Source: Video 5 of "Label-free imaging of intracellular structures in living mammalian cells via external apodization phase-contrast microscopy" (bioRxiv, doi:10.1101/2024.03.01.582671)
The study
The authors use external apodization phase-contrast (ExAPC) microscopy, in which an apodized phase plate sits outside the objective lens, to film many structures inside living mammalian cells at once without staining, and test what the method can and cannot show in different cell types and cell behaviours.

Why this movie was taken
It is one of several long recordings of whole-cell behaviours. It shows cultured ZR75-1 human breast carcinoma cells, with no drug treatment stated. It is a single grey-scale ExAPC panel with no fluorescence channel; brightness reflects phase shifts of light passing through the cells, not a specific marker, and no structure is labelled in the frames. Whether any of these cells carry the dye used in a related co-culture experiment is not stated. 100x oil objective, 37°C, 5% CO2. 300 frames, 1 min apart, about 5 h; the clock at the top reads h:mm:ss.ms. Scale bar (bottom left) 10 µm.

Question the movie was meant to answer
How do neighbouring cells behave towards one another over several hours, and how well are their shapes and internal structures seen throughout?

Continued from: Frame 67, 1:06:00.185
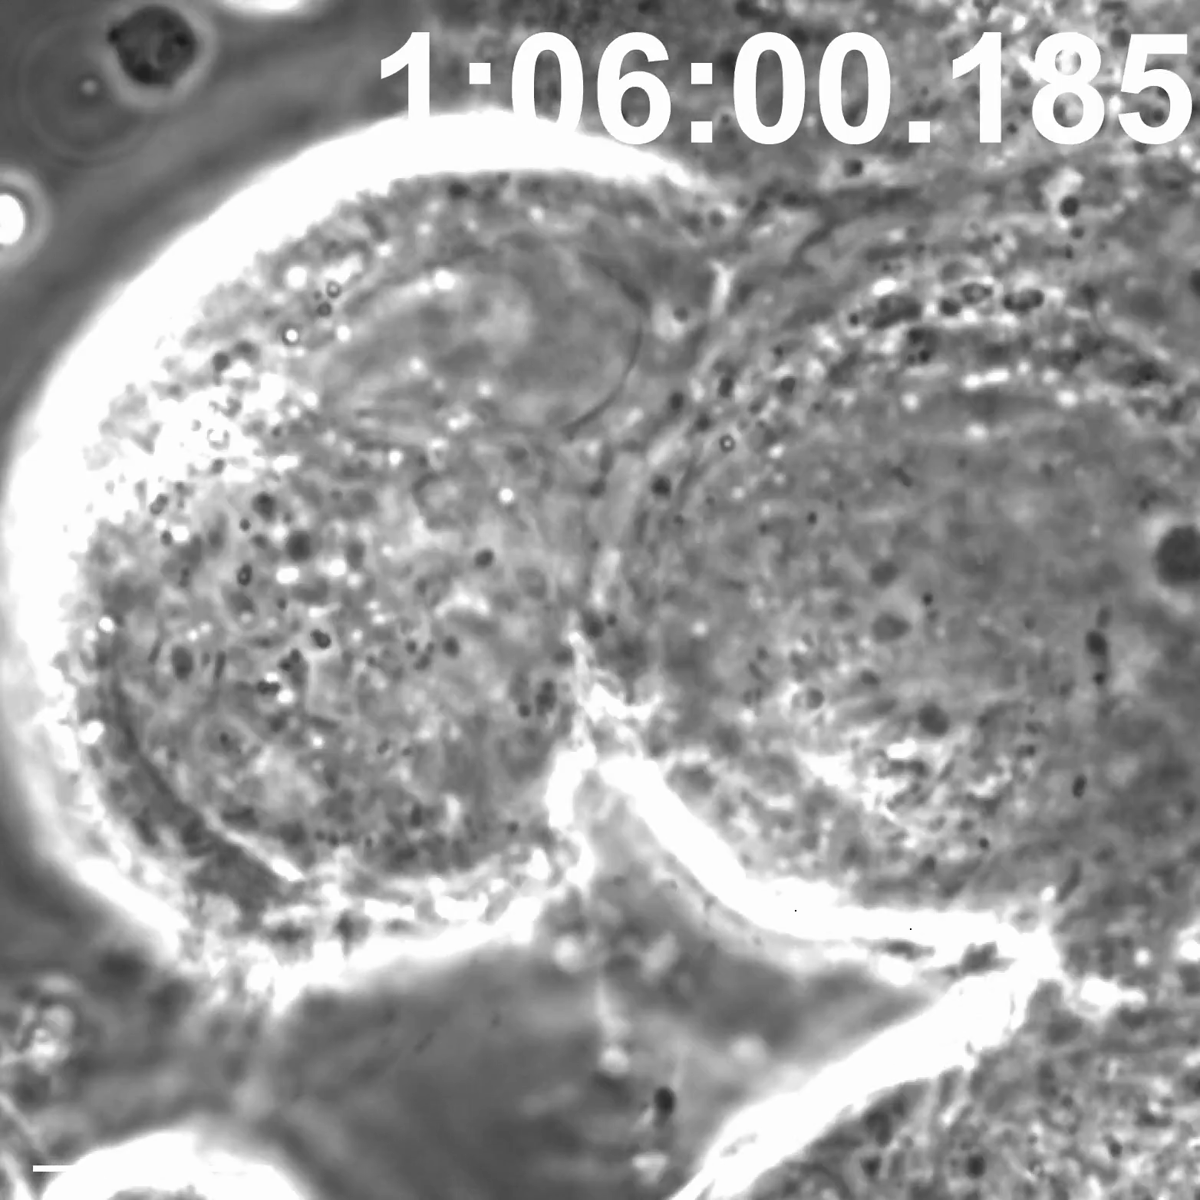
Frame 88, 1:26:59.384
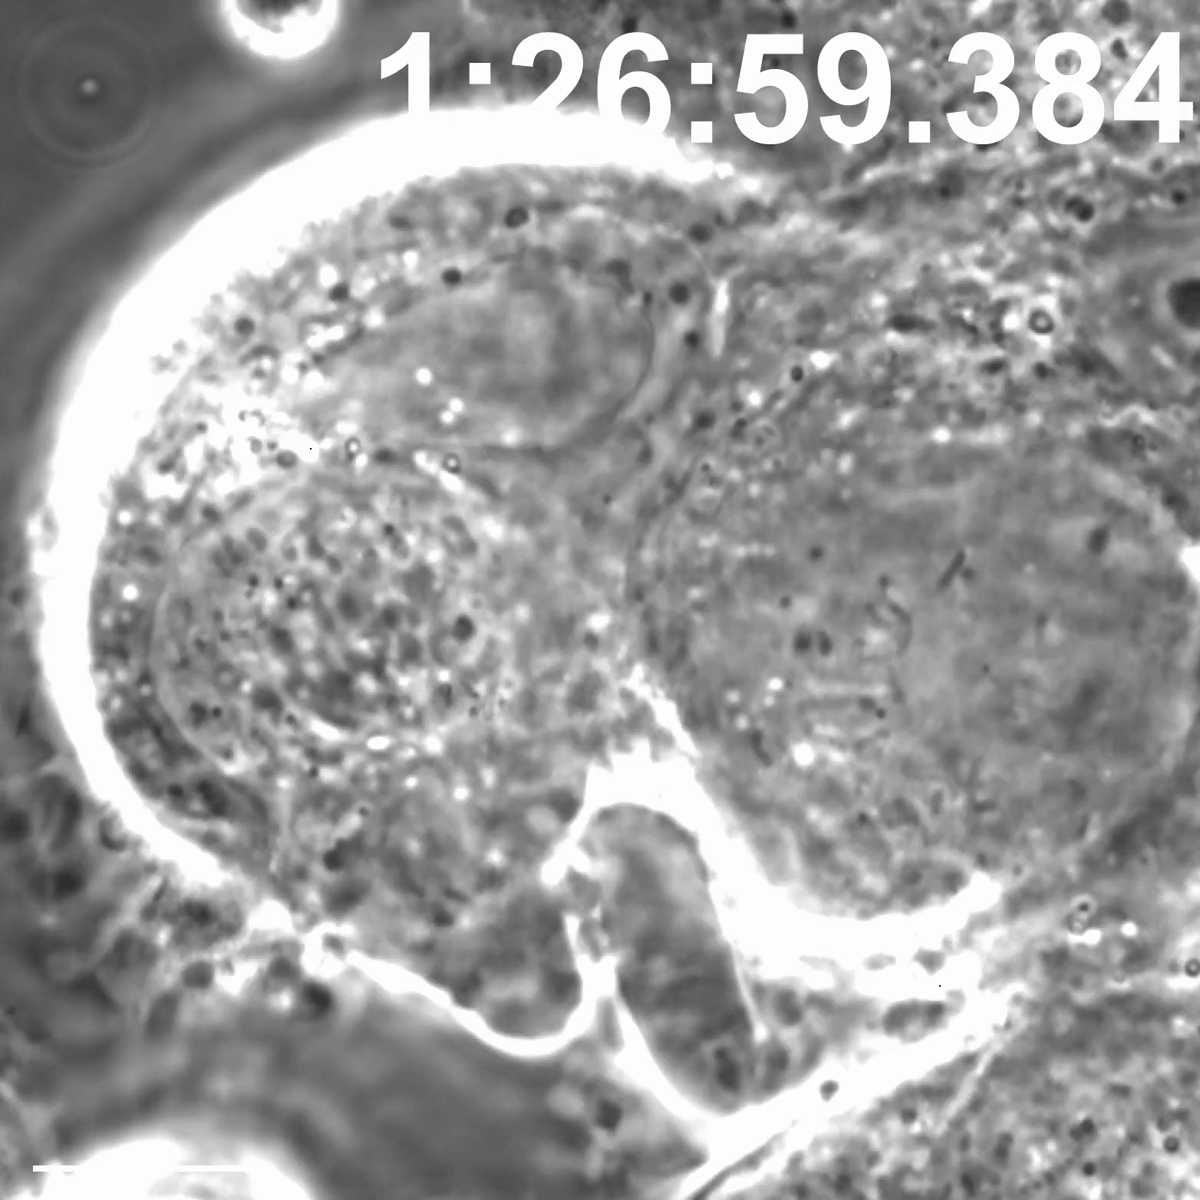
The central cell stops merely rounding and begins pushing outward at its exposed underside. Its margin becomes irregular from about 1:16, carries a small round bulge by 1:24, and by 1:27 has become a broad, smooth lobe reaching roughly 5 µm below its old edge. This speed and the granule-poor interior fit blebbing, where contractile pressure drives cytoplasm through a weakened patch of cortex, although actin-driven respreading is possible. A second, elongated lobe now fills much of the notch; its owner is unclear.

The opposite flank recedes by about 1.5 µm, consistent with cytoplasm shifting toward the lobe. The central cell's granules gather into a compact, rounded zone, without visible chromosomes. Its border with the flank crescent sharpens into a longer arc, so the crescent really does overlap it, but the cell protrudes beyond the crescent's tip. That weakens progressive entosis.

The large neighbour stays rounded, and its underside remains detached. Short rods appear in its smoother interior, probably mitochondria, suggesting cytoplasm there rather than nucleus.

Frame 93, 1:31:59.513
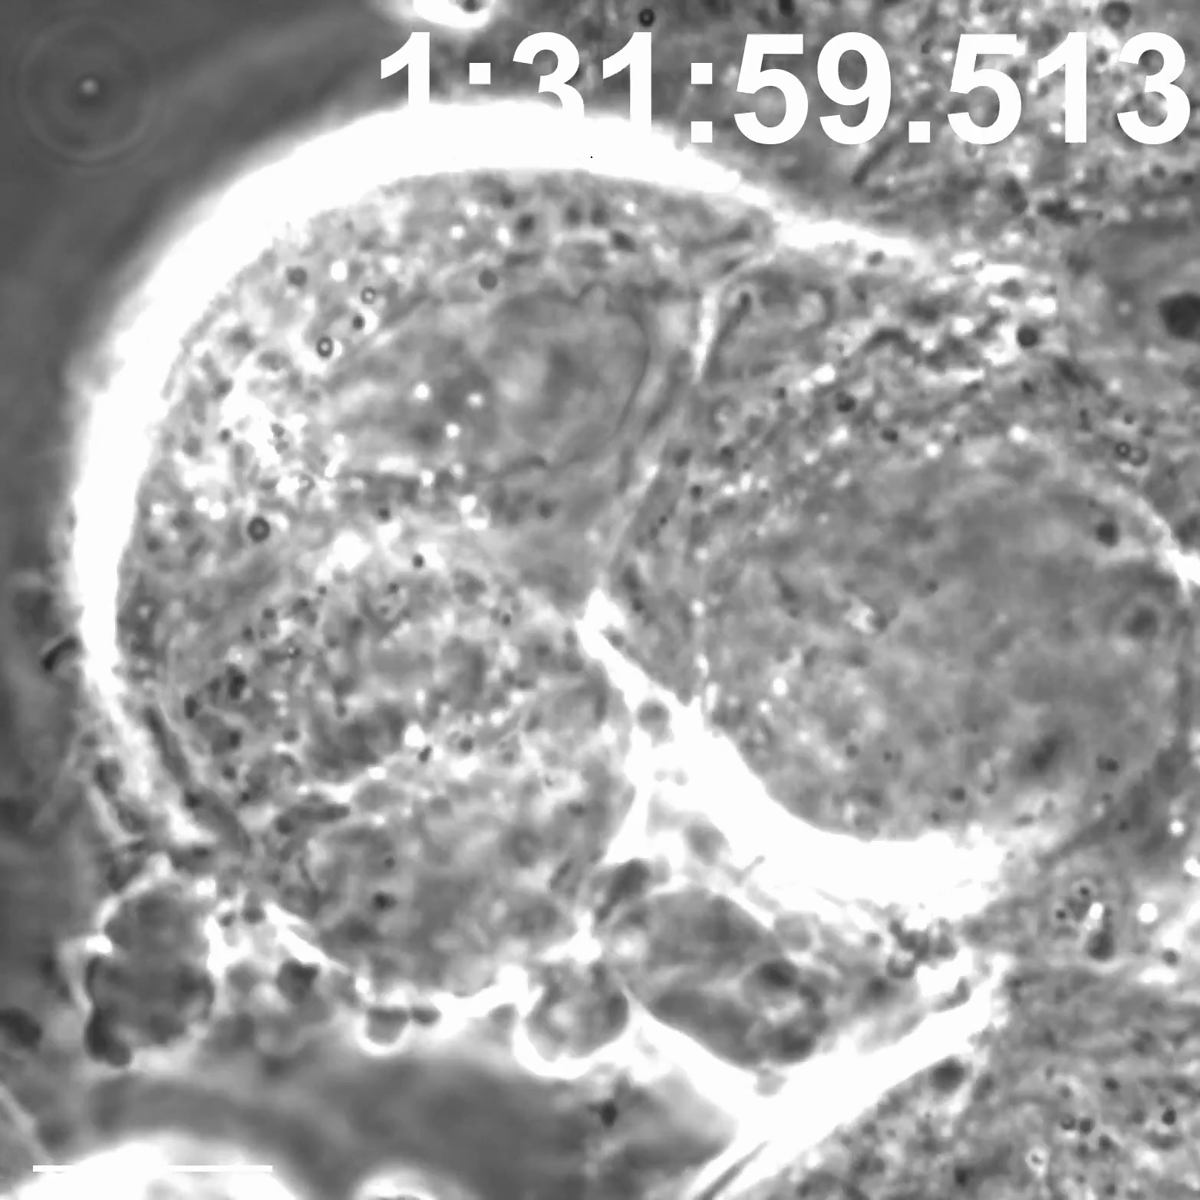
The central cell is now clearly blebbing: its broad lobe has retracted within a minute, which rules against the actin-driven respreading I left open. A smooth, granule-poor spherical bleb about 5 µm wide replaces it further along the margin at 1:28, shrinks by 1:29, and leaves only small knobs by 1:30. Another then swells near the crescent's tip and becomes lobulated by 1:32, though it could belong to the crescent's cell; smaller blebs also rise beside the notch. In other cells, pressure inflates membrane detached from its cortex, then a rebuilt actomyosin cortex pulls it back, and this rapid turnover fits. Over the same minutes the island's outer flank recedes by nearly 2 µm, as if contents were being driven toward the blebbing side.

The elongated lobe persists instead, drawing about 3 µm out of the notch and shortening; its owner remains uncertain. The vacated cleft deepens about 3 µm between the central cell and the large neighbour, so their contact is probably coming apart under tension. The upper cell stays attached, its nuclear envelope now sharply outlined and crinkled, perhaps folded by compression. In entosis of MCF10A cells the invading cell itself blebs heavily, with a cycle of about 2 min (PMC4091095), so this blebbing could accompany an invasion attempt, but enclosure has not advanced.

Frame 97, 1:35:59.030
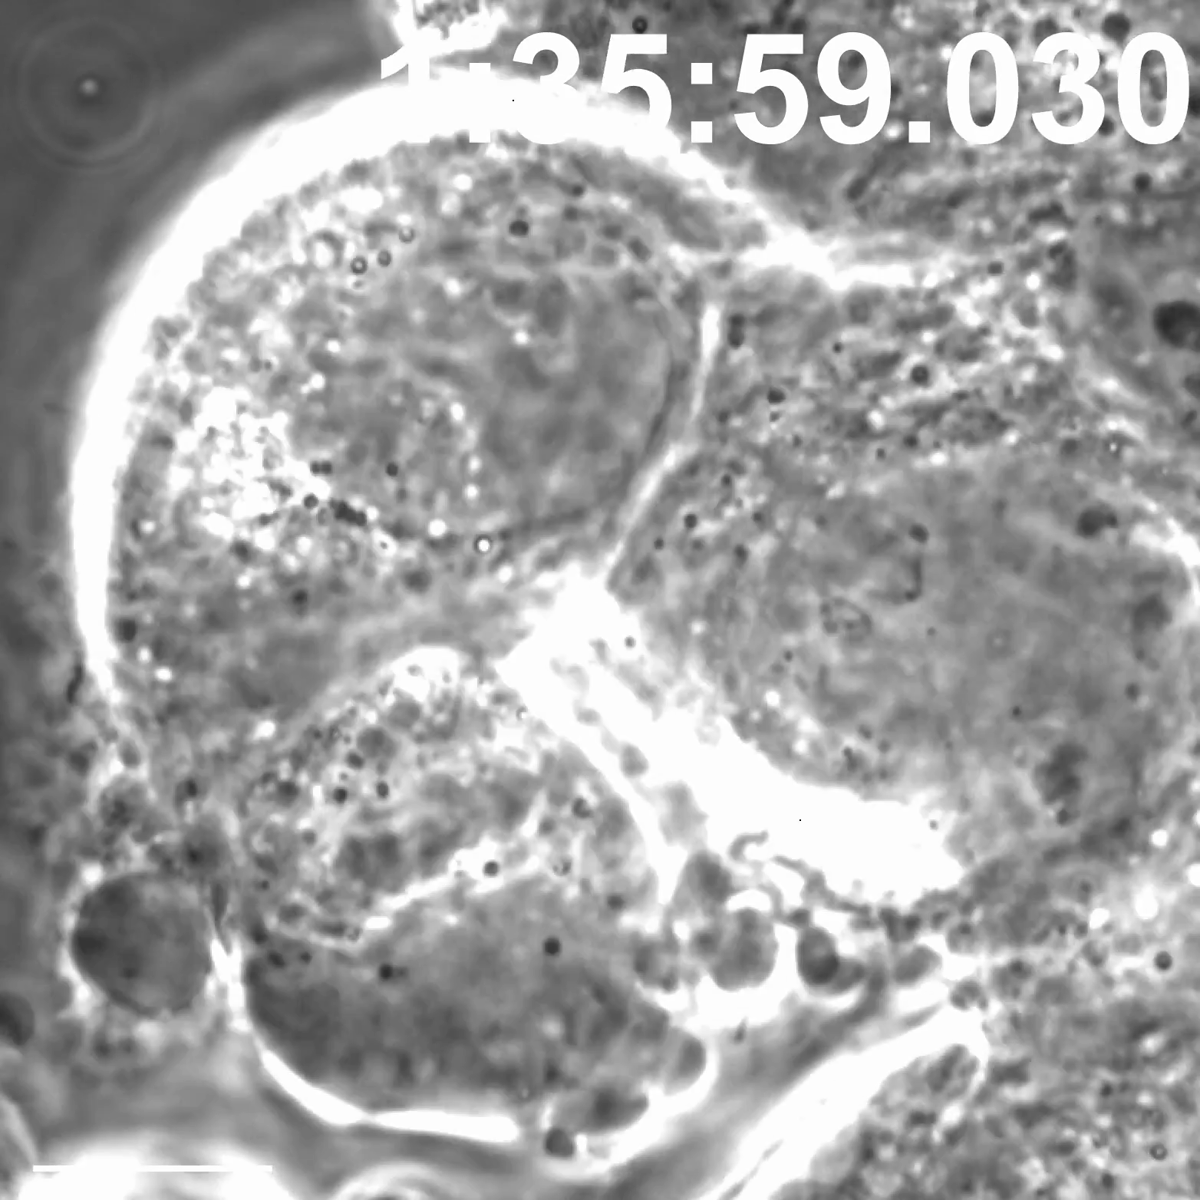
The central cell is being squeezed out from beneath the upper cell, the opposite of entosis. Its upper border becomes a distinct convex arc by 1:35 and sits lower by 1:36, while the upper cell's cytoplasm occupies the space above it and the flank crescent shortens. The cleft beside the large neighbour now reaches the three-cell corner and widens to roughly 4 to 5 µm, so that contact has largely come apart, though small blebs or strands remain inside.

Blebbing escalates: a bulge enters the cleft at 1:33 and withdraws by 1:35, while another swells underneath at 1:34. By 1:35 a broad, organelle-poor lobe has pushed the underside out by about 5 µm. Cortical pressure probably drives it, although the bright seam behind it could be a constriction or a cell boundary. The elongated lobe breaks into smaller blebs, whereas the body at the crescent's former tip becomes a persistent sphere, its owner unclear.

The upper cell's nucleus looks larger and rounder, its crinkles smoothed, consistent with relief from compression, though focus may contribute.

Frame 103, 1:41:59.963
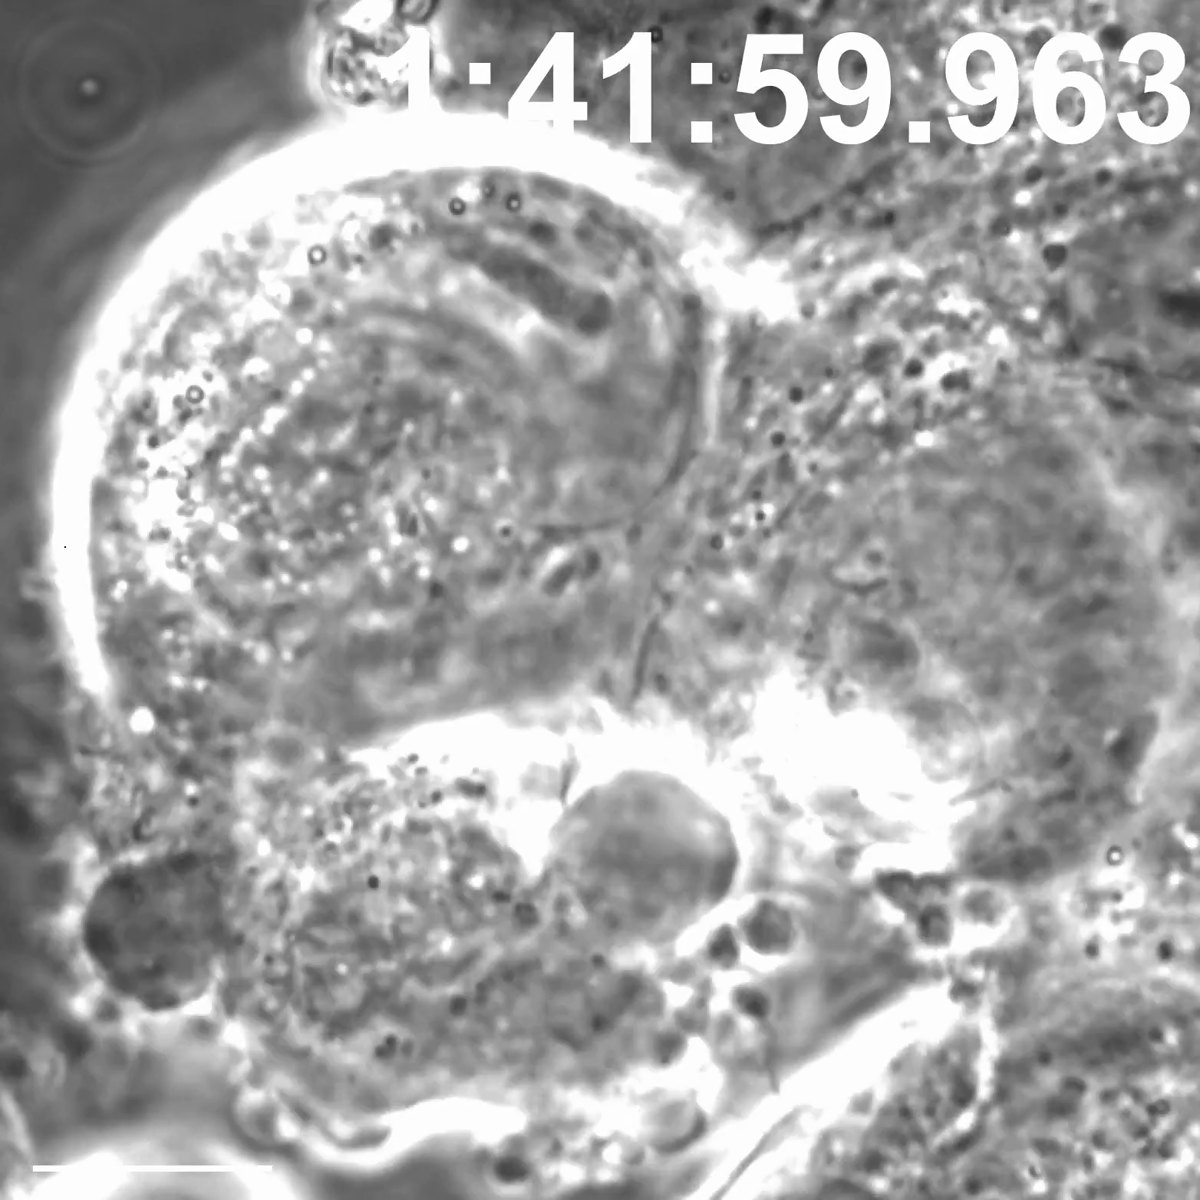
The central cell is detaching from both neighbours and being extruded, while they close ranks above it. The cleft, which ran mainly beside the large neighbour, spreads across the central cell's top between 1:38 and 1:41. Over the same minutes, the border between the upper cell and large neighbour lengthens by roughly 4 to 5 µm. The upper cell's cortical tension and the large neighbour's probably round them against each other as adhesion to the central cell fails.

Blebbing continues: one bleb fills the cleft by 1:38 and is gone as a distinct bulge by 1:39; another, smooth and about 7 µm wide, inflates by 1:42. The bright seam breaks up and granules enter the lower lobe, so the seam was probably an internal constriction, not the cell boundary I left open. This refilling fits a rebuilt cortex with cytoplasm flowing back. Apoptotic extrusion remains possible, but no condensed nucleus is evident.

The upper cell's nuclear region gains curved ridges and an elongated dense body, perhaps folding or tilt as it rounds; neither identifies mitosis.

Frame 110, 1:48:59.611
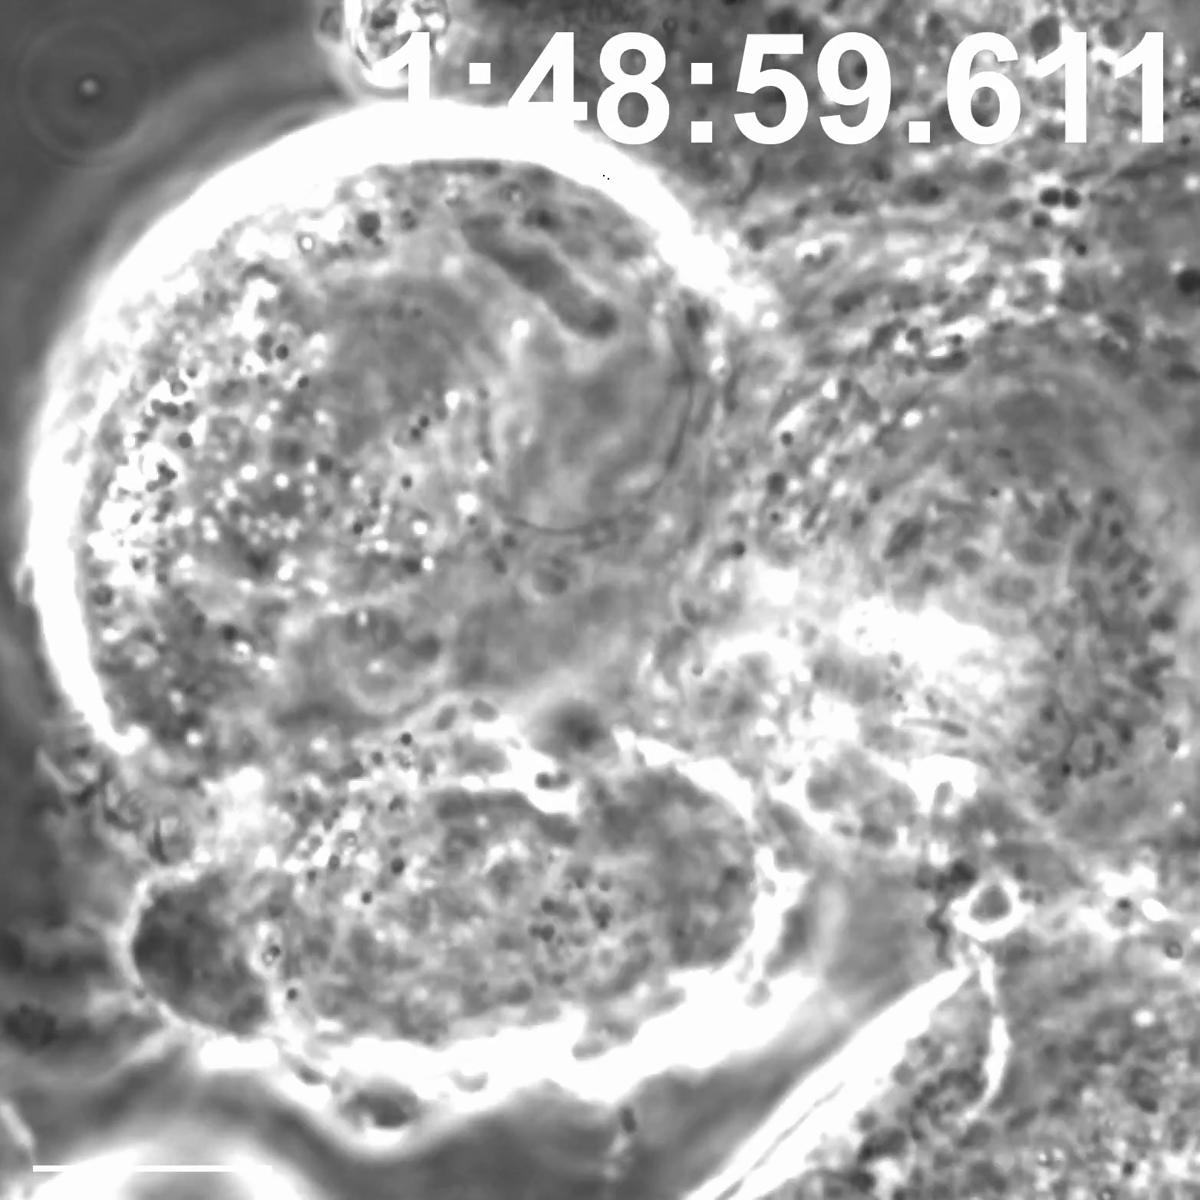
The central cell is drawing into a compact body while still blebbing, and most of the activity is now at its end toward the large neighbour. The 7 µm bleb is gone by 1:43, a new lobe swells by 1:44, and by 1:47 that end has shrunk back before bulging again. The lobes at 1:48 and 1:49 carry granules, so bulk cytoplasm is now pushed into this end, probably by contraction of the rest of the cortex. The underside pulls in by roughly 3 µm, leaving thin residual cytoplasm or membrane beyond it. The persistent sphere loses its roundness and moves inward with the cell's other end, making it probably the central cell's own long-lived bleb.

Extrusion is less complete than I suggested: granular material and small blebs now bridge much of the cleft beneath the upper cell, through renewed contact or overlap. The upper cell keeps rounding, its margin bulging about 1 µm further. Its nuclear region now shows two smooth parts on either side of a curved fold, with the granule-rich cytoplasm pressed into the angle between them, so the probable nucleus is being folded or indented from the cell's interior; what presses on it cannot be seen. The elongated dense body stays intact without separating, so mitosis remains unsupported.

